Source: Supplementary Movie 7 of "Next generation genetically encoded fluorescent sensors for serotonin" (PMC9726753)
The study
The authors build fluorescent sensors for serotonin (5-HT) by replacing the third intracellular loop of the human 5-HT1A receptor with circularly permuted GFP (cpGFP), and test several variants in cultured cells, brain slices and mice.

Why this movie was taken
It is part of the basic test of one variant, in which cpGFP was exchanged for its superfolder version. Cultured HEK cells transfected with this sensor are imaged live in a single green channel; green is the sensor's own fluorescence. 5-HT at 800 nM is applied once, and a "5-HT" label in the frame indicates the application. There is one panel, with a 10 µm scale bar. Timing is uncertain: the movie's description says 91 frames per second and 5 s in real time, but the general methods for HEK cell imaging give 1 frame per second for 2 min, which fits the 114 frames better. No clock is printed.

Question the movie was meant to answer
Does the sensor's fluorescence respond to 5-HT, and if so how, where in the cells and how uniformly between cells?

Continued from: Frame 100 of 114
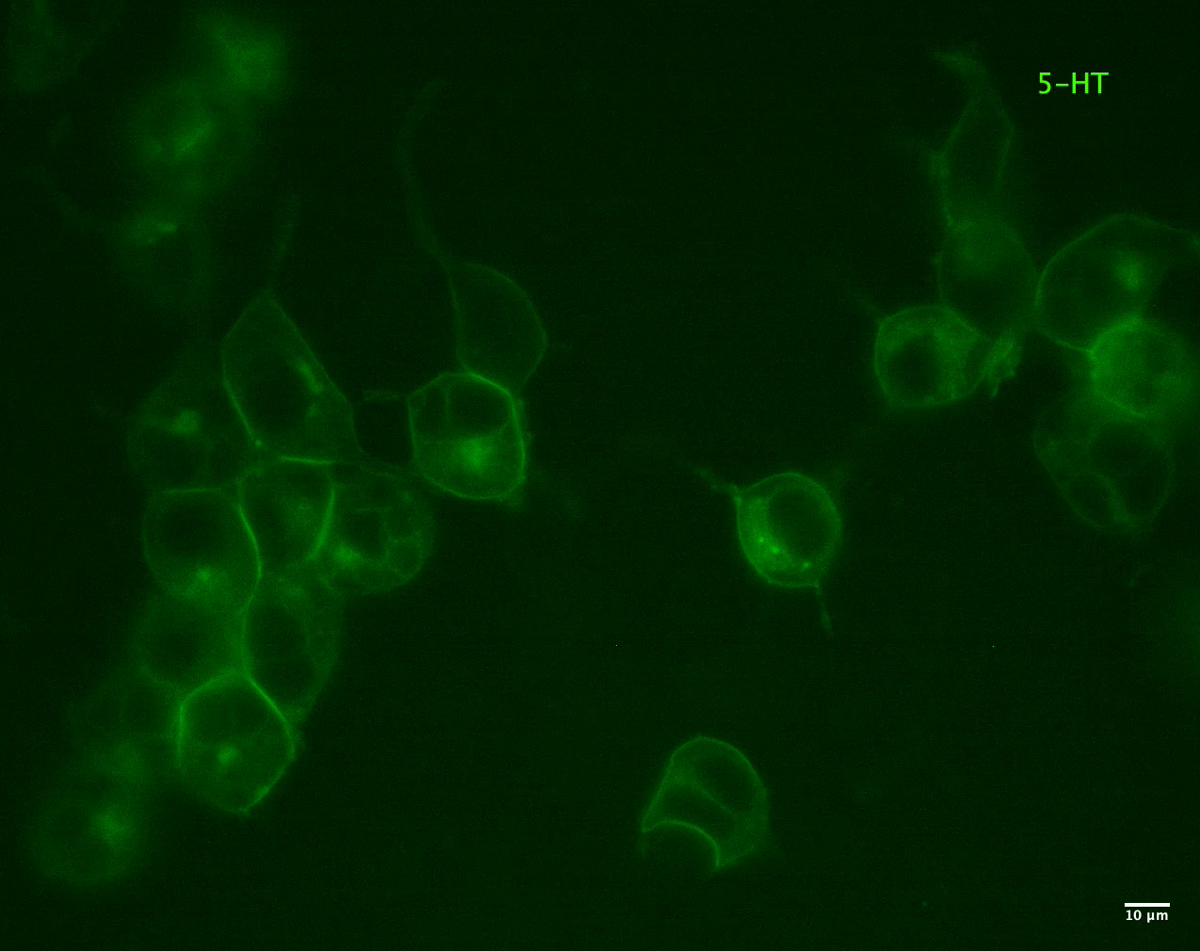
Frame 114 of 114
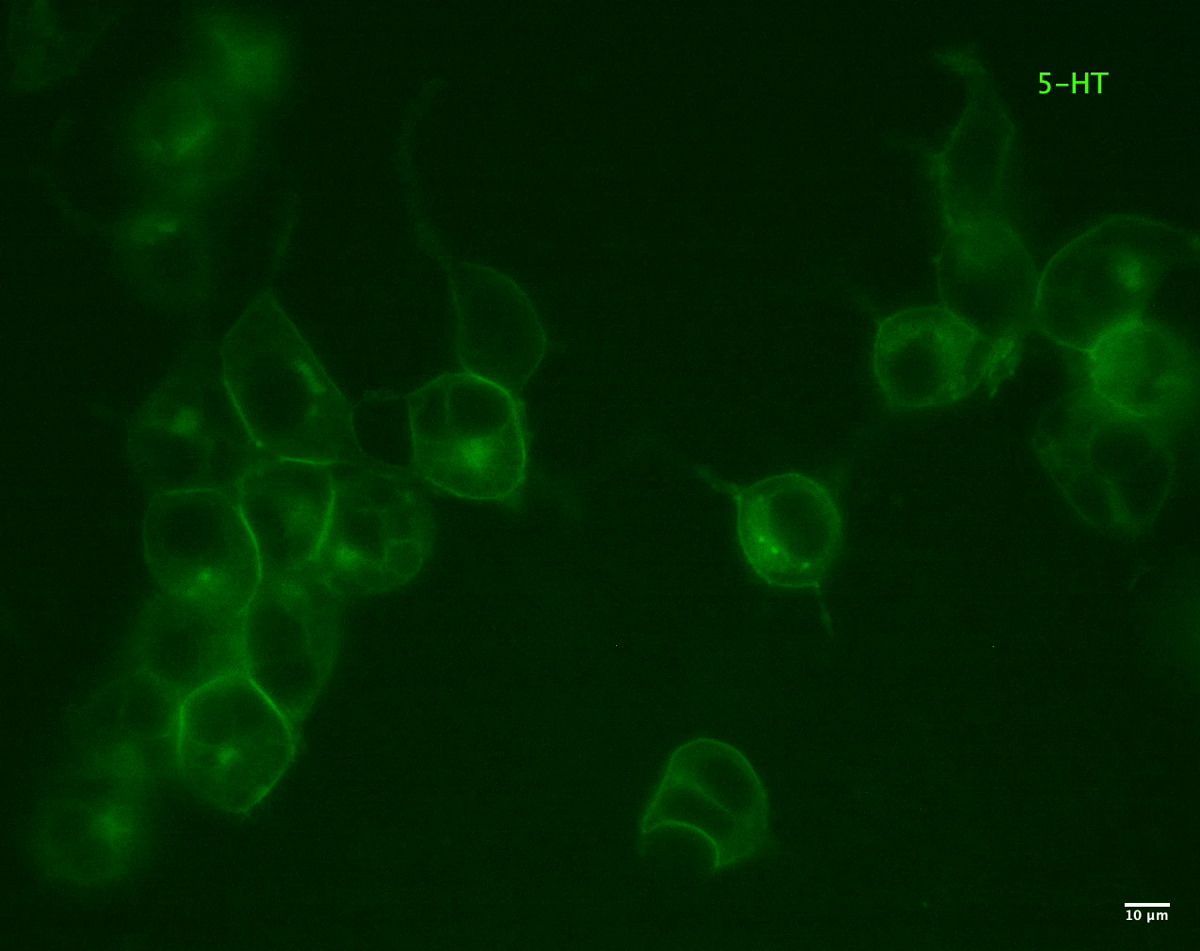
The surface sensor stays in its dim state to the end: from frame 100 to 114 the membranes, contacts and processes fade only by a trace, with no step or rebound. With serotonin applied once and no visible washout, receptors are probably still near the binding balance for this dose, and slow bleaching could account for the trace. Perinuclear patches and the isolated cell's puncta persist without multiplying, so large-scale internalisation remains unsupported.

Taken together, this superfolder variant seems to respond inversely: fluorescence falls after 5-HT, mainly at the plasma membrane, gradually, partially and in the same direction in all cells that can be judged. Receptor binding therefore probably still reaches the chromophore through TM5 and TM6, but darkens it. Without a vehicle control, antagonist or washout here, the movie cannot prove that the loss is ligand-specific or reversible, nor separate out all bleaching or focus drift.

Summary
The HEK cells display human 5-HT1A carrying superfolder cpGFP between TM5 and TM6, so a ligand-driven helix movement can alter the chromophore's brightness. At rest (frames 1 to 39), the sensor already glows along plasma membranes, contacts and processes, and in internal pools that are probably ER, Golgi or endosomes. Only slight fading occurs, probably from bleaching.

The 5-HT label appears at frame 40, and membranes still hold about 97% of their baseline at frame 46. Surface fluorescence then falls, most clearly after about frame 53 and fastest near frame 60, passes its half-point near frame 62, and nearly levels off from about frame 80 at roughly one third of baseline. Perinuclear patches and puncta persist, and the cells keep their shapes. Serotonin reaching surface receptors and shifting them into a less fluorescent state explains this best, though the movie does not show the conformational change itself. At 1 frame per second, the main decline would span roughly 25 s. The time base is uncertain, but a companion HEK movie described as 1 frame per second for 120 s has almost the same number of frames and its label at the same frame, which favours that rate.

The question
The sensor's fluorescence falls after 5-HT: an inverse, gradual and partial response, without recovery. It occurs mainly at the plasma membrane, including processes and contacts, while internal patches are largely spared. All cells that can be judged dim, and the fractional loss is fairly uniform: most membranes lose about 60 to 75% of their signal above local surroundings, whether they began dim or bright. Faint cells nearly lose their outlines because they began faint. Timing is less uniform, with free edges leading and packed membranes trailing. Frames 1 to 31 give the baseline, frame 60 the steep fall, and frames 85 and 114 the near-plateau. Direction, location and uniformity are fairly clear; causation is only partly answered, because there is no vehicle, antagonist or washout control here. The pre-label fading, continued to the end, would explain less than 10% of baseline. A companion movie of the same sensor at 50 nM shows a slower, smaller fall, which fits dose dependence, although those are other cells.

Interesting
1. Perinuclear patches and the isolated cell's puncta are mostly spared. They look brighter late, but their raw signal never rises; most of those in focus lose only about 5 to 15%, and they stand out because surface glow around them is lost. They may hold sensor that 5-HT cannot reach: in HEK293 cells, dopamine activated D1 receptors at the plasma membrane but not at the Golgi, whereas a membrane-permeant agonist reached both (PMC9098220). A permeant 5-HT1A agonist with organelle markers would test it.

2. Dimming lags the label by about 14 frames and then falls steeply. Late arrival of ligand is my main guess, since slow sensor kinetics alone should start the decline at once. A companion movie of the related sensor sDarken at the same dose was dimming within about five frames of its label, so either delivery or the sensor differs. Fast local perfusion with a tracer dye, comparing both sensors, would separate these.

3. Contacts and free edges end at similar fractions of baseline, but contacts reach half-response about two frames later, and the tightly packed, very bright cell about five frames later. Limited access through clefts, or capture of 5-HT by dense receptors, may explain this. My confidence is moderate for the order and low for the cause, since interior glow and near-limit brightness blur the strongest sites. Low and high doses on sparse and packed cells, with a membrane dye, would test it.

